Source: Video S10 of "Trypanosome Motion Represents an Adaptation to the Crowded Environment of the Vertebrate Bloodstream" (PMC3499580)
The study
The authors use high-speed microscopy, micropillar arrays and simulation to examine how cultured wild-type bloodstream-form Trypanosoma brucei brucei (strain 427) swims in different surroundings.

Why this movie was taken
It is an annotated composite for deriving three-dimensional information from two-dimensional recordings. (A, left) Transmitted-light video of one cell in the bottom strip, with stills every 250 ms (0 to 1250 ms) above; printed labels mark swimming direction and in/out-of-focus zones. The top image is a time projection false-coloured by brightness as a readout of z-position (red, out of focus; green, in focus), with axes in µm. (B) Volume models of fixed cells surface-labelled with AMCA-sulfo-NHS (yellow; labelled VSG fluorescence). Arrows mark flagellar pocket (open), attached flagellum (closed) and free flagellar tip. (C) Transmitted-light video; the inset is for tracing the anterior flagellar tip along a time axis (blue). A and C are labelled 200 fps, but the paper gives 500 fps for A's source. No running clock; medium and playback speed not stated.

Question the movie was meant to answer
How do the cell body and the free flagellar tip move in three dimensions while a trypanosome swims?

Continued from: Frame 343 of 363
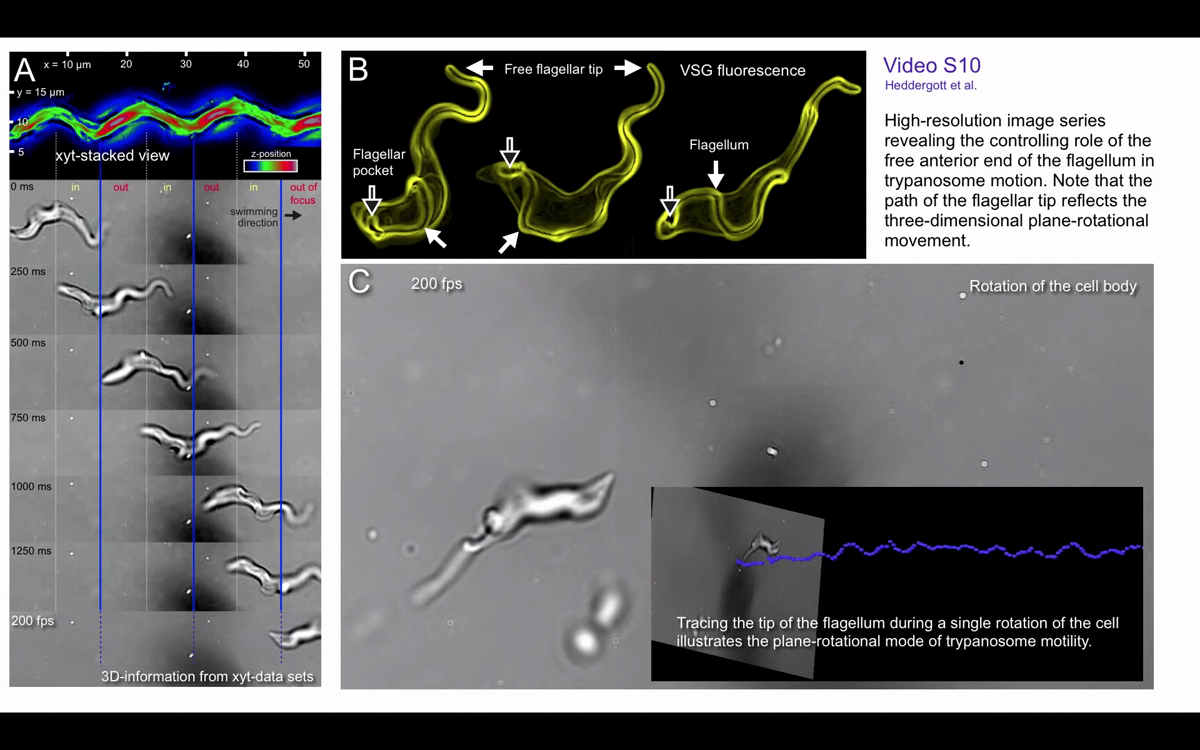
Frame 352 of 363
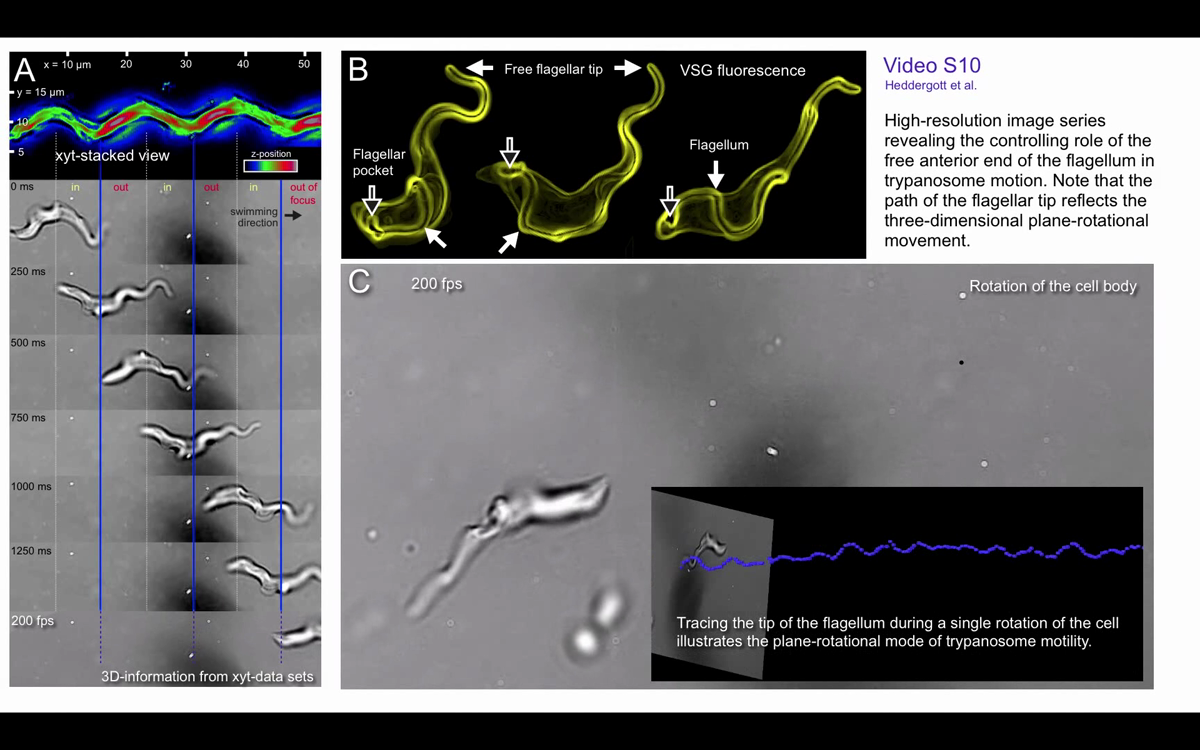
The flagellum passes its last visible bend into the front of the body and reaches forward, and its beat may be starting to turn back across the line of sight. The bright bead at the base of the free part fades while the looped kink behind it remains, and the pale free part gains firmer edges and a shallow new bend toward its tip. The tip shows no new hook yet. As in earlier episodes, this fits a tilted wave rather than a stalled axoneme, although a low-amplitude phase is not excluded. The last few frames repeat one image, so the cell's stillness there is not a pause in beating.

The tip gains about twice as much ground as the posterior end, so part of its reach is probably unbending rather than swimming. The posterior loses its pointed wedge and side contour and becomes a smoother, blunter rod, consistent with slight rolling, though twisting could contribute.

In the inset, the tip changes from a nearly straight reach to a sideways hook as the traced swings grow larger. The inset and main recording show different moments of the beat and should not be matched directly.

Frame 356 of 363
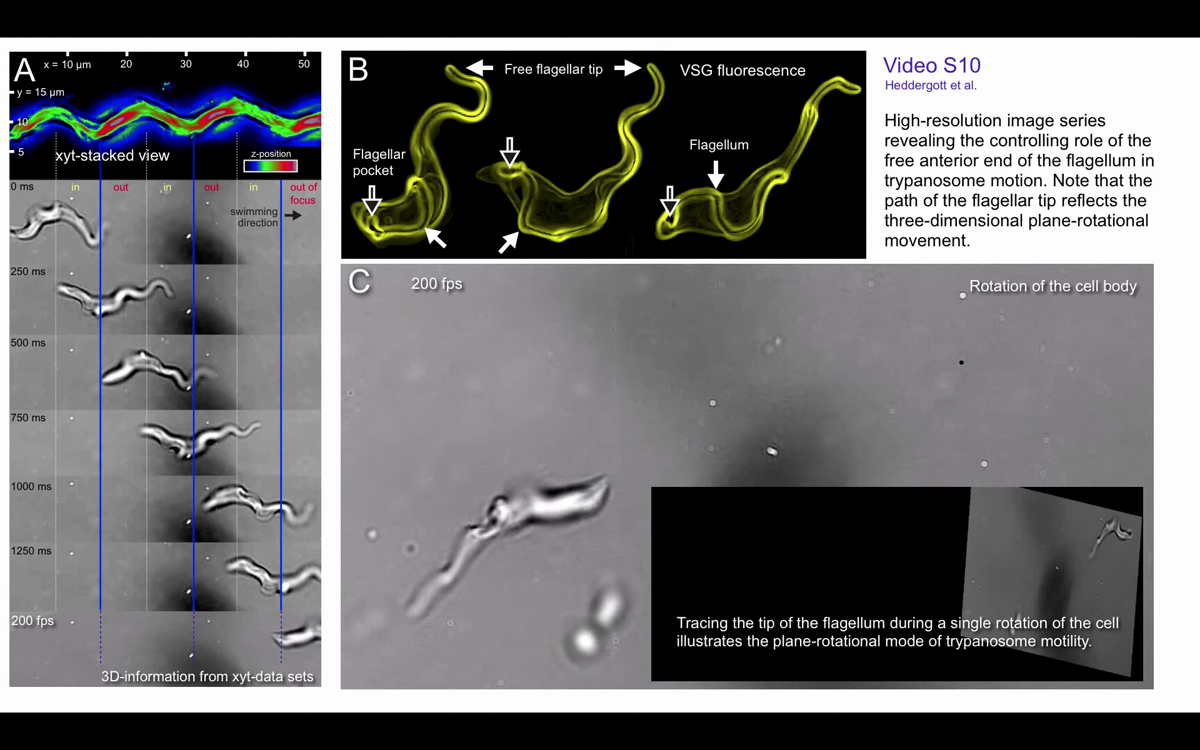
The trypanosome shows no new beat, roll or net advance here. Its free flagellum keeps the same straight reach and shallow ripple, and its body keeps the blunt posterior and kinked front. Because flagellar waves and swimming halt together, and the mirrored strip is equally still, this is a held video image rather than an axoneme that stopped. The expected swing of the beat back across the line of sight therefore remains untested.

The inset restarts with its early view and no trace, another replay. The completed trace holds about ten to twelve tip swings for the labelled single rotation, so each beat carries the cell through only a small part of a turn. The swings shrink in two separate stretches, near the middle and again toward the end, and are larger before, between and after them. A roughly planar wave turning once should look edge-on twice, so the trace fits that reading. Because it follows the tip in projection, it cannot exclude a beat that is partly three-dimensional or varies in amplitude.

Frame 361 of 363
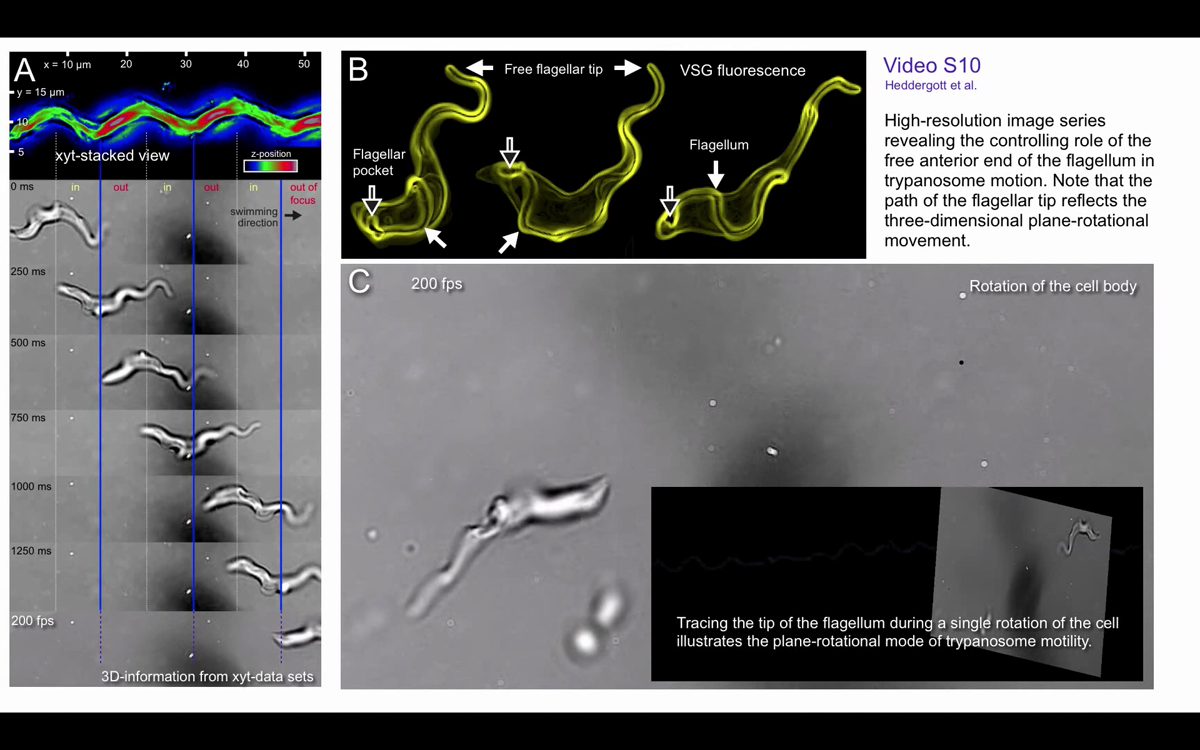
The trypanosome in the inset starts a beat at its free flagellar tip. The distal flagellum, nearly straight at first, curls into a small hook that deepens as the extreme tip swings sideways and blurs, while the body keeps almost the same arched outline. Bending appears at the tip before the body visibly responds, as expected if dynein-driven waves start distally and travel toward the base. It fits the tip leading the body, but order alone does not show that the tip controls the cell. The blur suggests the tip is leaving the focal plane, though its small size and rapid motion could contribute.

This is the same cell seen early in the main recording, when its straight tip first curled into a hook, so it adds no independent beat to the case for rotation. The tip trace fades in on both sides of the cell, so it again summarises the whole record.

The main view and its mirrored strip remain unchanged, consistent with held images. Across the movie the cell's views returned in the same order about every 110 frames, which supports a beat whose plane turns as the cell makes full, slow rolls. The direction of those rolls remains open.

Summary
The trypanosome swims with its flagellum leading. Bends start near the free tip and run toward the base, and because the flagellum is attached along a curved path, they also deform the body. Known dynein-driven waves would do this. The cell hooks its tip, extends it and passes the crest rearward about every 11 movie frames, with clear hooks near frames 88, 201 and 265 and trains of bends near 137, 256 and 316. Between these, the free flagellum looks nearly straight about every 55 frames, in two alternating forms: thin and beaded (around 10, 110, 225 and 335) and pale and blurred (around 54, 170 and 282). The wave plane is probably tilting toward the optical axis. The body changes profile more slowly and advances throughout, by about 36 µm across the stills. The main image is held from frame 348.

Only one cell is shown. The strip is a mirror image of the main recording, the stills are drawn from it and the inset replays its early part. They are not independent support, and handedness is unsafe to read. The stills are also unevenly spaced (64, 58, 51, 75 and 25 frames), so their printed times are approximate.

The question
The movie answers much of this. The tip swings sideways, hooks and leaves focus, while bends travel rearward into a body that advances and changes its visible face. The body's views return in the same forward order about every 110 frames, with a different, oppositely curved view halfway. This favours full turns over rocking back and forth, with about ten beats and 15 µm of swimming per turn. At the labelled 200 fps, that would mean roughly 25 beats and 2.4 turns per second at 36 µm/s; the printed still times give about 21, 2.0 and 30. Published bloodstream-form cells beat at about 20 Hz, turn at about 2.7 Hz and swim at about 28 µm/s in a medium of 5 mPa·s (PMC12136433), and three-dimensional imaging elsewhere shows tip-to-base beating with rotation about the long axis (PMC6737910). The direction of turning remains unknown here, because defocus doesn't say above or below. Bending begins at the tip (88, 265–266; inset 361), but order alone doesn't prove that the tip controls the cell.

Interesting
First, the body bends stand nearly still in the field, on alternate sides every 7–8 µm, while the cell moves through them and flagellar crests sweep rearward. The cell seems to thread a corkscrew path with little sideways slip. I am confident of the observation; the cause is probably a curved body rolling once per 15 µm. Tracking these bends at different viscosities would test it.

Second, the edge-on episodes come twice per turn, as a roughly planar beat should show, and the tip trace has two low-amplitude stretches in its labelled single rotation. Confidence is moderate, because a beat that weakens twice per turn would look similar. Holographic tracking of tip and body together could separate these.

Third, the posterior end keeps advancing while the tip swings back (88, 265). Several bends in series may smooth the thrust, so that no single tip stroke sets the speed. The motion is fairly clear; the mechanism is a guess. Measuring posterior speed against bend number and phase, or laser-shortening the free flagellum, would test it.

